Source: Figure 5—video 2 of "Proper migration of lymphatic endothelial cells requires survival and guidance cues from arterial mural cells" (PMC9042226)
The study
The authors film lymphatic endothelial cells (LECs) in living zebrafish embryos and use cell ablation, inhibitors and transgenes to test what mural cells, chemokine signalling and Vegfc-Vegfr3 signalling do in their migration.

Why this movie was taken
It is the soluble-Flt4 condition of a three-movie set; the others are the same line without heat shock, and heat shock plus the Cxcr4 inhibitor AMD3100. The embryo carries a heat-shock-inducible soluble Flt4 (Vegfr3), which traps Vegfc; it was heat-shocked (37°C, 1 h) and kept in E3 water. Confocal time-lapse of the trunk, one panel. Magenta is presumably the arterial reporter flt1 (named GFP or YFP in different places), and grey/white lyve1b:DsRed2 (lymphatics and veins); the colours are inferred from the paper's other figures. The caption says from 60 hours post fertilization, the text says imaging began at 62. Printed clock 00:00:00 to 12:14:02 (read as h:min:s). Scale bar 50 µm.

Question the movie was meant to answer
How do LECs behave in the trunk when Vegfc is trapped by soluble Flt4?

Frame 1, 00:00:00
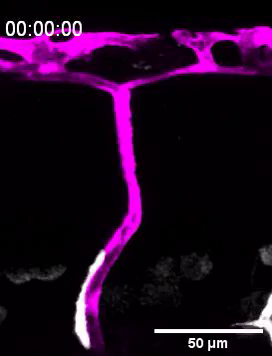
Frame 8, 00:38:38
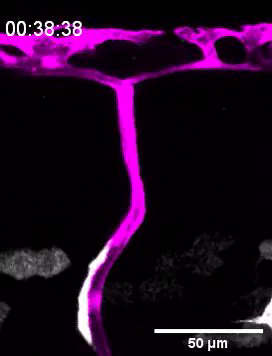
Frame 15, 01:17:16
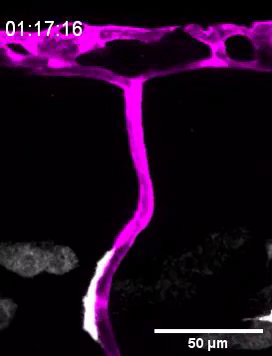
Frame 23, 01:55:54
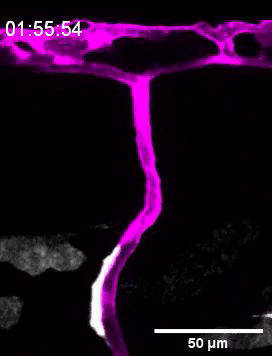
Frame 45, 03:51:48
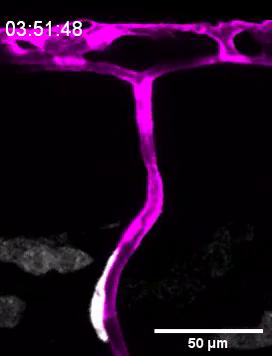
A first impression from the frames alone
The LEC shrinks to less than half its length but stays attached to the artery. Frames: the cell goes from a smooth strip of about 45 µm to a compact body of about 17 µm by 09:40. It never visibly leaves the vessel, fragments or divides, and it ends near the middle of its starting footprint. Known: Vegfc-Vegfr3 signalling supports LEC migration and survival. Inference: when Vegfc is trapped, the cell may lose the ability to stay extended before it loses adhesion to the artery, so elongation and attachment would depend on different signals. Failing health, heat shock or light stress could produce the same rounding, and transgene effect cannot be separated from these in one embryo.

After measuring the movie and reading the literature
Lymphatic cell deprived of growth signal balls up
In one zebrafish embryo in which the lymphatic growth signal Vegfc was trapped, the one lymphatic cell in view pulled in its upper end, then its lower end, and became a compact lump beside the artery, which fits the retreat and cell loss the paper already plots; whether the cell was dying, and what holds it at the artery, was not tested.

What cannot be tested comes first: the movie has no death marker, nuclear marker or adhesion marker, and it shows one cell in one embryo. What is seen is solid for that cell.

A migrating lymphatic endothelial cell normally climbs the intersegmental artery. Here, with Vegfc trapped by soluble Flt4, the cell did the reverse. Its longest dimension fell from 45.6 to 16.8 µm at 9:40 and 16.4 µm at 12:14, whatever threshold was used. The dorsal, leading end withdrew first while the ventral end held for about eight hours; then the ventral end withdrew. The size of that second step depends on the landmark: 9.5 µm against the upper artery, 11.6 µm against a muscle cell, 6.0 µm against the artery bend. The shrinkage was not steady: the cell shortened at 4:30 and partly recovered. Small blebs came and almost went, and the body stayed in one main piece beside the artery in projection.

Comparison supports loss of Vegfc signal as the cause without proving it. The unshocked transgenic cell climbed, as did the paper's heat-shocked wild-type cell, a group with no plotted death, so heat shock alone is unlikely. Both other movies with Vegfc or ERK signalling blocked show shortening, but in different ways. A MEK-inhibited sprout shortened to about half its height. With soluble Flt4 plus AMD3100 the tip barely moved for 6.5 h, then the cell collapsed into a blebbed lump and was fragmenting at the next time point. A lump can therefore be a step before death; here it remained whole for 2.5 h. A lasting compact body was seen in 0 of 5 other movies. One measurement weakens the causal reading: this embryo's artery looked narrow from the start, about 7 µm against 18.5 and 11 in the two companion movies, so an embryo-specific problem remains possible.

The source paper already covers the core. Figure 5B shows this cell compact at 9 and 12 h; Figure 5C-D plot net retreat for the condition, and my 1.7 µm per hour fits; Figure 5-supplement 1 plots about one third LEC death. Figure 5-supplement 2 shows extended LECs in heat-shocked wild type. Retracting sprouts are also described in yap1 and grb2b mutants.

What is left is a closer description of shape in one cell. The proposed separation of elongation from attachment is untested: a cell that shrinks onto its own footprint stays beside the artery whatever its adhesion. My inference is regression for lack of Vegfc, with death a little more likely than not.

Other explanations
1) Pre-apoptotic shrinkage (about 55%; overlaps the best explanation). For: projected area falls 38% after 5:48, blebs appear, one third of LECs die in this condition, and in video 3 an LEC collapses into a blebbed lump at one time point and is fragmenting at the next. Against: here the body stays whole for 2.5 h and blebs subside.
2) Elongation and attachment depend on different signals (first reader; about 8%). For: the order of events allows it. Against or untested: adhesion not perturbed, contact only in projection, a cell shrinking onto its own footprint stays beside the artery anyway; video-3 fragments also lie beside it.
3) Embryo-specific poor health, poor flow or light damage (about 15%). For: apparent artery width is 7.2 µm at the start against 18.5 (-hs) and 11.1 (soluble Flt4 + AMD3100); single embryo. Against: artery stays intact and its width hardly changes (6.5-7.4 µm) over 12 h. Depth and projection may also alter width.
4) Heat shock alone (about 3%): opposed by the heat-shocked wild type.
5) Drift, focus, threshold or display (about 2%): checks.
6) Mitotic rounding (about 2%): 2.5 h compact with no division seen.

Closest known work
PMC9042226 (source; opened): nearest; same cell and condition, retreat and death quantified. Left as new: only the shape measurements and the two-step order of the ends, in 1 cell.
PMC6516831 (Yap1; passages opened): MZyap1 sprouts from the vein are thickened, retracted or turn ventrally; SL327 lowers PL number at 66 hpf. Earlier sprouts; no isolated compacting cell.
PMC8205915 (Grb2b; passages opened): mutant sprouts fail to make a stable connection with an artery and retract. Earlier stage; connection lost, not kept.
PMC8308560 (CDF; abstract opening only): blocked lymphangiogenesis; cell shape not checked.

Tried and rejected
Drift (three landmarks), threshold choice (four levels), hidden dim extension (gain 4), repeated frames (20 distinct), heat shock alone. Positive checks: an extent measurement detects growth in Fig 5 video 1 (38 to about 113 µm, all components, including the horizontal cell), tip loss in video 3 (34 to 4 µm above the horizontal cell), MEK-inhibited shortening (83 to 44 px at threshold 60) and DMSO growth (93 to 185 px by mid-movie, later limited by the clock mask and dimming). Brightness was not used (saturation). The skeleton length and contact fraction were noisy at 8:22. Eight searches found no report of a compact LEC remaining at the artery. Corrected from the first version: the number of searches, the area fall (38% after 5:48), the video-3 account (a brief lump does precede fragmentation), and the bend landmark that gives a smaller ventral shift.

